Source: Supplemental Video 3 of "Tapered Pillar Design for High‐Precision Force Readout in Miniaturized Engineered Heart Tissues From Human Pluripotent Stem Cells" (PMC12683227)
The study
The authors grow small heart tissues around pairs of flexible silicone (PDMS) pillars in 96-well plates and compare straight (90°) and tapered (75°, 80°) pillars of different stiffness. Each tissue is seeded from 70% cardiomyocytes, 15% cardiac fibroblasts and 15% endothelial cells, all derived from one human induced pluripotent stem cell line, in a collagen/Matrigel gel.

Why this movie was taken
It appears to be one of the contraction-assay recordings, in which pillar displacement is tracked to calculate force. Single panel, transmitted light on an inverted microscope, no fluorescent marker: dark tissue around two pale rectangular pillars. The methods give 10 s recordings at 100 frames per second, at 37 °C and 5% CO2, on day 7, 10 or 14. Many frames in this file are repeats. No clock or scale bar. The caption does not say which pillar angle, stiffness or day is shown, nor whether the tissue is unstimulated or electrically paced (1 or 2 Hz).

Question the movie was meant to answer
Do the tissue and the pillars move during the recording and, if so, how far, how fast and with what timing?

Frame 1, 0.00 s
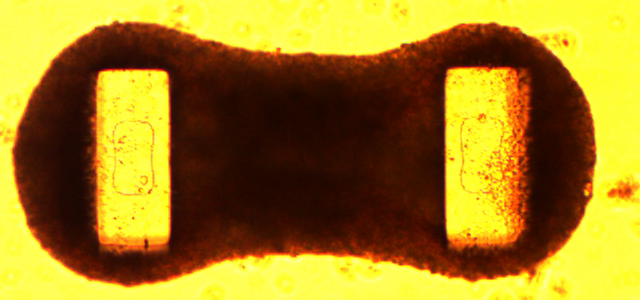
This is a miniature engineered heart tissue: iPSC-derived cardiomyocytes, cardiac fibroblasts and endothelial cells have condensed their collagen/Matrigel gel into one continuous body anchored around two flexible silicone pillars. The tissue is thick and cell-dense enough to block most of the transmitted light, while the clear pillars let it through. Its narrowed waist and smooth, inward-curved flanks show that compaction is well advanced. In similar tissues, fibroblasts and other cells pull on the matrix, and the pillars resist, creating a standing tension that helps align cardiomyocytes along the pillar-to-pillar axis. Alignment itself cannot be resolved here.

In a beating cardiomyocyte, an action potential admits calcium, which triggers further release from the sarcoplasmic reticulum; calcium binding to troponin lets myosin pull on actin. If cells coupled by gap junctions fire together, the tissue should shorten and draw the pillars inward, and they should spring back as calcium is cleared. Pillar deflection multiplied by stiffness gives force.

The tissue is intact and fully encloses both pillars, so it can transmit load to them. One pillar shows a broad grainy side face, perhaps from taper or from bending under resting tension. A single frame cannot tell whether the tissue is relaxed or mid-twitch; this is the reference position.

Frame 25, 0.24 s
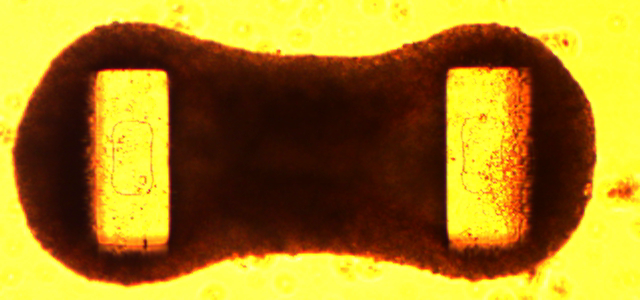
The tissue is relaxing. Its two pillars move slightly apart, opening the gap between their inner faces by roughly 1%, and because they move in opposite directions, stage drift cannot explain it. Most of the recoil comes in the first 0.08 s or so and then fades toward a plateau, as expected for the tail of a twitch. The cardiomyocytes are probably clearing calcium, mainly by SERCA pumping it back into the sarcoplasmic reticulum and by sodium–calcium exchange at the membrane. Cross-bridges then detach, and the bent silicone returns its stored elastic energy by stretching the tissue.

The outer face of one pillar becomes more visible as it moves, suggesting a change in tilt, so bending probably contributes to the side face noted earlier on the other. The first frame was therefore partly contracted, not a resting reference; the current position is nearer to rest. The contraction itself, its peak and the beating rate have not been seen yet.

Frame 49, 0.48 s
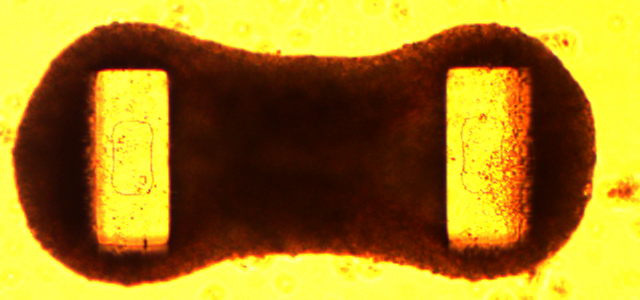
The tissue rests between beats, and at 0.48 s the next contraction is just starting. The pillars recoil almost fully by about 0.15 s and then separate only by a further creep of a few percent of the beat's travel until about 0.46 s. In the last 0.02 s both turn and move inward by about 4% of that travel. The steady part of the rest supports taking this spacing as the diastolic baseline for measuring active deflection. It does not mean zero force: any standing matrix and cell tension would still be balanced by bent silicone.

During the rest, cytosolic calcium is probably low with few cross-bridges cycling, and the slow creep may be the last of them detaching or the viscoelastic matrix settling. What ends the rest is not visible. A pacing pulse could do it, or, if the tissue is unpaced, cardiomyocytes reaching threshold: iPSC-derived cells often have little of the inward-rectifier current (IK1) that stabilises resting potential (PMC4315032). No patch twitches out of step at this resolution.

The preceding contraction began before 0 s, so this beat interval already exceeds about 0.47 s. If playback is real time, the instantaneous rate is below about 2.1 Hz, making 2 Hz pacing unlikely but not excluded.

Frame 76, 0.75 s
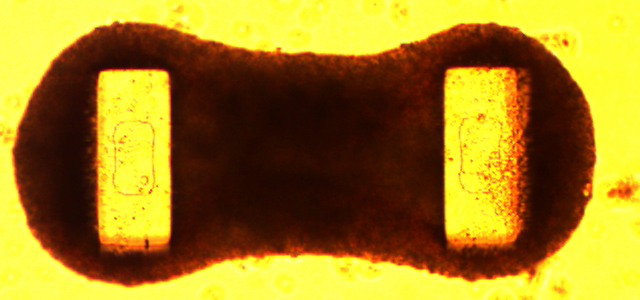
The tissue contracts, giving the first view of a beat's rising phase. The two pillars have been moving toward each other since about 0.47 s; they are halfway in by 0.57 s and nine-tenths in by about 0.67 s. By 0.75 s the gap is about 1.4% narrower, slightly exceeding the earlier recoil, and the inward motion has all but stopped, so the tissue is essentially at its peak. Cardiomyocytes have probably fired action potentials and released calcium, letting cross-bridges pull. Both pillars start together, but this says little about conduction: a single muscle strung between two springs loads both nearly equally, whichever end fires first.

The waist widens by nearly 2% as the tissue shortens. Uniform shortening of 1.4% at constant volume would widen it by only about 0.7% if width and depth grew alike, so the waist may shorten more than the pillar gap or bulge mainly in this plane. The outer face of one pillar narrows again, supporting pillar tilt. The tissue's outer ends hardly move, perhaps because that outline lies lower on the pillars, where bending displaces them less.

Rise from rest to peak takes nearly 0.3 s. At 0 s the previous beat was already past its peak, so if it rose as slowly, the interval exceeds about 0.75 s; with real-time playback, 2 Hz pacing becomes unlikely.

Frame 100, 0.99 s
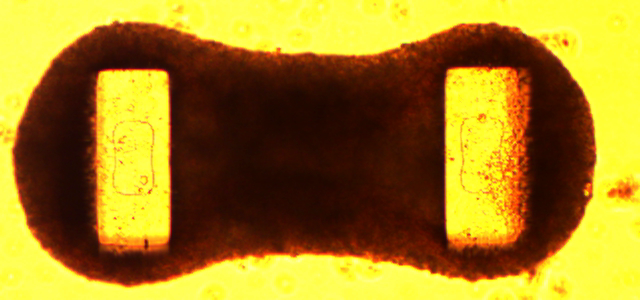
The tissue reaches its peak near 0.77 s and then relaxes in two stages, without a flat hold. The pillars drift apart slowly at first, giving back about 6% of their travel by 0.86 s, 10% by 0.90 s and 17% by 0.94 s. Release then accelerates, and by 0.99 s about a third of the travel has been returned. The tissue therefore bears most of its load for about 0.3 s, with cardiomyocyte force only slowly losing ground to the bent silicone.

Slow early release probably means that calcium and attached cross-bridges outlast the peak. A long action potential or slow calcium removal, both plausible in iPSC-derived cardiomyocytes, could do this, as could staggered activation. Isolated cardiac myofibrils also relax slowly and then quickly when calcium is withdrawn, the fast phase beginning when a few weak sarcomeres suddenly lengthen (PMC7932984). Sarcomeres and calcium are not visible here, so the parallel is only suggestive.

The tissue is now close to its phase at 0 s, slightly earlier in relaxation. If playback is real time, the beat interval is near 1 s, which fits 1 Hz pacing or a similar spontaneous rate; one cycle cannot separate them.

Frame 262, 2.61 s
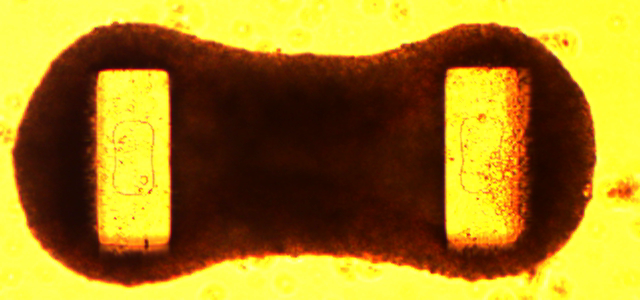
The tissue keeps a regular beat, and this frame catches it shortening again. The pillars are nearly as far apart as at 0.99 s, but then the tissue was relaxing and now it is contracting, about three-quarters of the way to its peak. In the preceding beat it is largely shortened at 1.62 s, peaks near 1.77 s, has slipped only slightly by 1.87 s and is about a third released at 1.99 s. It is near rest from about 2.12 s until the next contraction begins near 2.47 s. Release falls at almost the same phase at 0.99 and 1.99 s, and half-shortening recurs at 0.57, 1.57 and 2.57 s, so the period is very close to 1 s.

Each beat returns to the same pillar spacing without visible resting drift, missed beats or change in tissue outline. Cardiomyocytes therefore probably clear most activating calcium within the roughly 0.4 s rest, leaving little time for residual tension to build up.

Such regularity strengthens the case for 1 Hz pacing if playback is real time, though a very steady spontaneous pacemaker would look the same.

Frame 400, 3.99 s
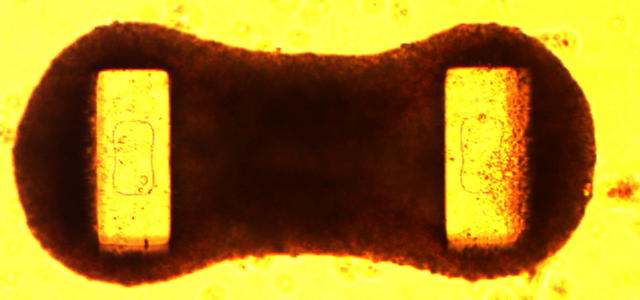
The tissue completes another full beat and ends where it did a second earlier, letting go of its contraction. The pillars rest farthest apart from about 3.12 to 3.47 s, are about four-fifths drawn in by 3.62 s, peak near 3.77 s and, after a slow early release, have given back about a third of their travel at 3.99 s. Partial release now recurs at 0.99, 1.99, 3.00 and 3.99 s, so the period stays close to 1 s, assuming real-time playback. That fits 1 Hz pacing, but steady spontaneous firing is not excluded.

The pillars cover a similar distance each beat, so the tissue delivers similar peak force, with no visible fatigue or resting drift. Cardiomyocytes are probably reloading the sarcoplasmic reticulum with about as much calcium as they release. One pillar's outer face opens at rest and closes during shortening, again indicating bending.

Most shortening occurs within about 0.12 s here. The main fast phases of shortening and release are of similar speed; what makes the beat asymmetric is the slow start of relaxation, during which cross-bridges probably stay attached while calcium begins to fall.

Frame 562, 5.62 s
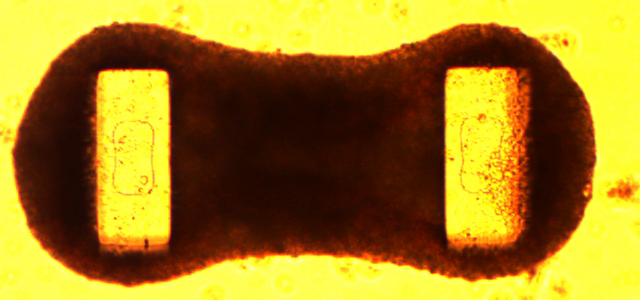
The tissue repeats the same beat and is shortening again, with no large change in its contractile state since 3.99 s. The pillars are drawn together from 4.62 to 4.87 s with a peak near 4.77 s, partly released at 4.99 s and farthest apart from 5.13 to about 5.47 s. At 5.62 s they are back where they were at 4.62 s, so the period remains about 1 s if playback is real time. Most of this shortening fits between 5.50 and 5.62 s.

No strong–weak alternation appears between beats, so cardiomyocytes are probably returning sarcoplasmic reticulum calcium to nearly the same level each time, and excitation reaches a similar share of the tissue. From first pull to almost complete release the twitch lasts about 0.6 s, somewhat over half the cycle. At 2 Hz, a twitch this long would not fit within one 0.5 s interval unless it shortened, as cardiac twitches commonly do at faster rates. The steady rhythm still fits either 1 Hz pacing or a stable spontaneous pacemaker.

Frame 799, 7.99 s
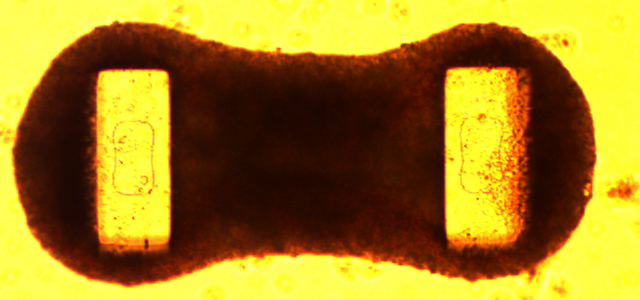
The tissue keeps the same beat after two more seconds. Partial release comes at 7.00 s and again at 7.99 s. The pillars rest widest from about 7.12 to 7.47 s, are about four-fifths drawn in by 7.62 s, peak near 7.77 s and are only slightly released at 7.87 s.

Partial release near 0.99 s and again at 7.99 s gives a mean period close to 1.00 s over seven beats, if playback is real time, and successive intervals differ by no more than about a millisecond. In spontaneously beating iPSC-cardiomyocyte clusters, intervals varied by about 3% (PMC6773847), roughly 30 ms at this rate. So steady a rhythm at 1 Hz makes pacing much more likely, though no stimulus is visible.

The resting spacing is unchanged, while the inward travel is now about 2–3% greater than in the first full beat, having crept up beat by beat. Peak force is therefore probably holding or rising very slightly, with no fatigue or rising resting tension. Slightly more calcium stored and released each beat could explain this, but calcium is not visible. Eight seconds is too short to show remodelling by fibroblasts.

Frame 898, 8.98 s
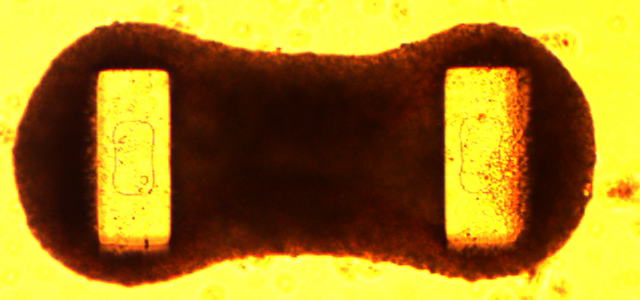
The tissue completes one more beat and again ends part-way through release. The pillars rest widest from about 8.15 to 8.47 s, are mostly drawn in by 8.65 s, reach their closest near 8.77 s and have given back over a quarter of their travel by 8.98 s. Partial release at 0.99 and 8.98 s spans eight beats, keeping the mean period at about 1.00 s if playback is real time. This favours 1 Hz pacing without proving it.

Most shortening comes early, with a small further pull before the peak. This fits an elastic load: each further bend of the silicone raises the resistance, so the cardiomyocytes' shortening slows until their force balances the pillars. Cross-bridges that are still being recruited could add the late pull.

The gap closes by roughly 1.5%, about 3% more travel than in the first full beat, from an unchanged resting spacing. Peak force is therefore probably steady to very slightly rising. Its absolute value needs a length scale and the pillar stiffness.

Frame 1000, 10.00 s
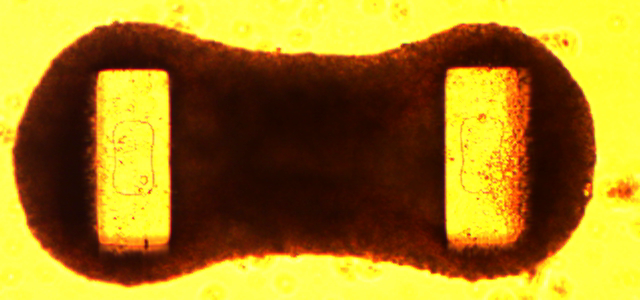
The tissue completes one more beat and ends the recording relaxing. The pillars stand widest from about 9.15 to 9.47 s, are mostly drawn in by 9.66 s, reach their closest near 9.77 s and are more than a third released at 10.00 s. They have let go slightly more than at 8.98 s, as expected if the period is 1.00 s and this frame falls about 0.02 s later in the cycle. Cytosolic calcium is probably falling, letting cross-bridges detach while the silicone stretches the tissue back.

Over the recording, both pillars move inward once per second, closing their gap by roughly 1.4–1.5%, with no resting drift, missed beat or strong–weak alternation. The travel rises smoothly by about 3% from the first full beat to the last, a slight strengthening and not fatigue. Cardiomyocytes are therefore probably being recruited to a similar extent each beat, with calcium cycling nearly constant or very slightly rising. Beat intervals agree to about a millisecond, so if playback is real time, 1 Hz pacing is the much likelier driver, but only a stimulus record could prove it.

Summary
This engineered heart tissue works as a small muscle strung between two elastic springs. Its iPSC-derived cardiomyocytes shorten together and bend both silicone pillars inward; as cross-bridges detach, the silicone stretches the tissue back. Calcium release and removal probably drive each cycle, though neither is visible.

The recording opens during a relaxation, and the pillars are almost at rest by about 0.15 s. Shortening begins near 0.47 s, is half complete at 0.57 s and peaks near 0.77 s. Release then starts slowly, speeds up after about 0.95 s and is nearly complete by about 1.1 s. This cycle recurs every 1.00 s, giving ten contraction onsets through 10.00 s, with intervals agreeing to about a millisecond. Each beat takes about 0.17 s to go from 10% to 90% shortened. The gap closes by 1.4–1.5%, with no missed beat, strong–weak alternation or resting drift. The travel creeps up by about 3% over the ten beats, so the tissue strengthens very slightly and does not tire. Cardiomyocytes are therefore probably recruited to a similar extent each beat, with nearly constant calcium cycling.

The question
Yes, tissue and pillars move, and the movie answers this clearly for motion and timing. Both pillars move inward together: compare 0.00, 2.61 or 7.99 s, all part-way through a beat, with the strongly contracted 0.75 s; 0.44 s shows rest. Surface marks on the two pillars travel nearly equal distances, while loose debris outside the tissue stays still, so this is not stage drift. The tissue is more than half contracted for about 0.45 s of each second.

Distance and speed are answered only in relative terms. The closure is about four pixels with no scale bar; the fastest phases move the gap by about 9–11% of its width per second. Simultaneous pillar motion cannot reveal conduction, because the tissue loads both ends nearly equally. The 1 Hz rate assumes real-time playback. Spontaneous iPSC-cardiomyocyte clusters varied by about 3% between beats (PMC6773847), against about 0.02% here, and four other tissues recorded in this study beat at the same 1.00 s period. Pacing at 1 Hz is therefore strongly favoured, though no stimulus is visible. Force cannot be calculated without pillar stiffness and scale.

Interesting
1. The tissue stays above four-fifths of its peak shortening for about 0.33 s, because release starts slowly before it accelerates. Its twitch is also the longest of the five tissues compared: about 0.46 s at half height against 0.30–0.37 s, all at the same rate. Long action potentials, slow calcium removal, slow cross-bridge detachment or staggered activation could explain this; isolated cardiac myofibrils also relax slowly and then quickly (PMC7932984). The time course is certain, the cause a guess. Simultaneous voltage and calcium imaging, with and without SERCA inhibition, would test it.

2. The tissue's outer ends hardly move while the pillars do, and the waist widens by nearly 2% although the gap closes by only about 1.4%. Strain may concentrate between the pillars, leaving cells behind them to work under different mechanics, or the outer outline may lie lower on the pillars. The difference in motion is clear, its cause is not. Side-view imaging, regional strain maps and sarcomere staining would separate these.

3. One pillar shows a much broader outer side face throughout. Unequal tissue pull is an unlikely cause, because a tissue at rest must load both pillars about equally. Unequal stiffness also looks unlikely, because marks on the two pillars are deflected by nearly the same distance each beat; moulding, starting tilt or viewing angle is more likely. The asymmetry is certain, its cause is not. Imaging the pillars before seeding and after relaxing the tissue with blebbistatin would test it.

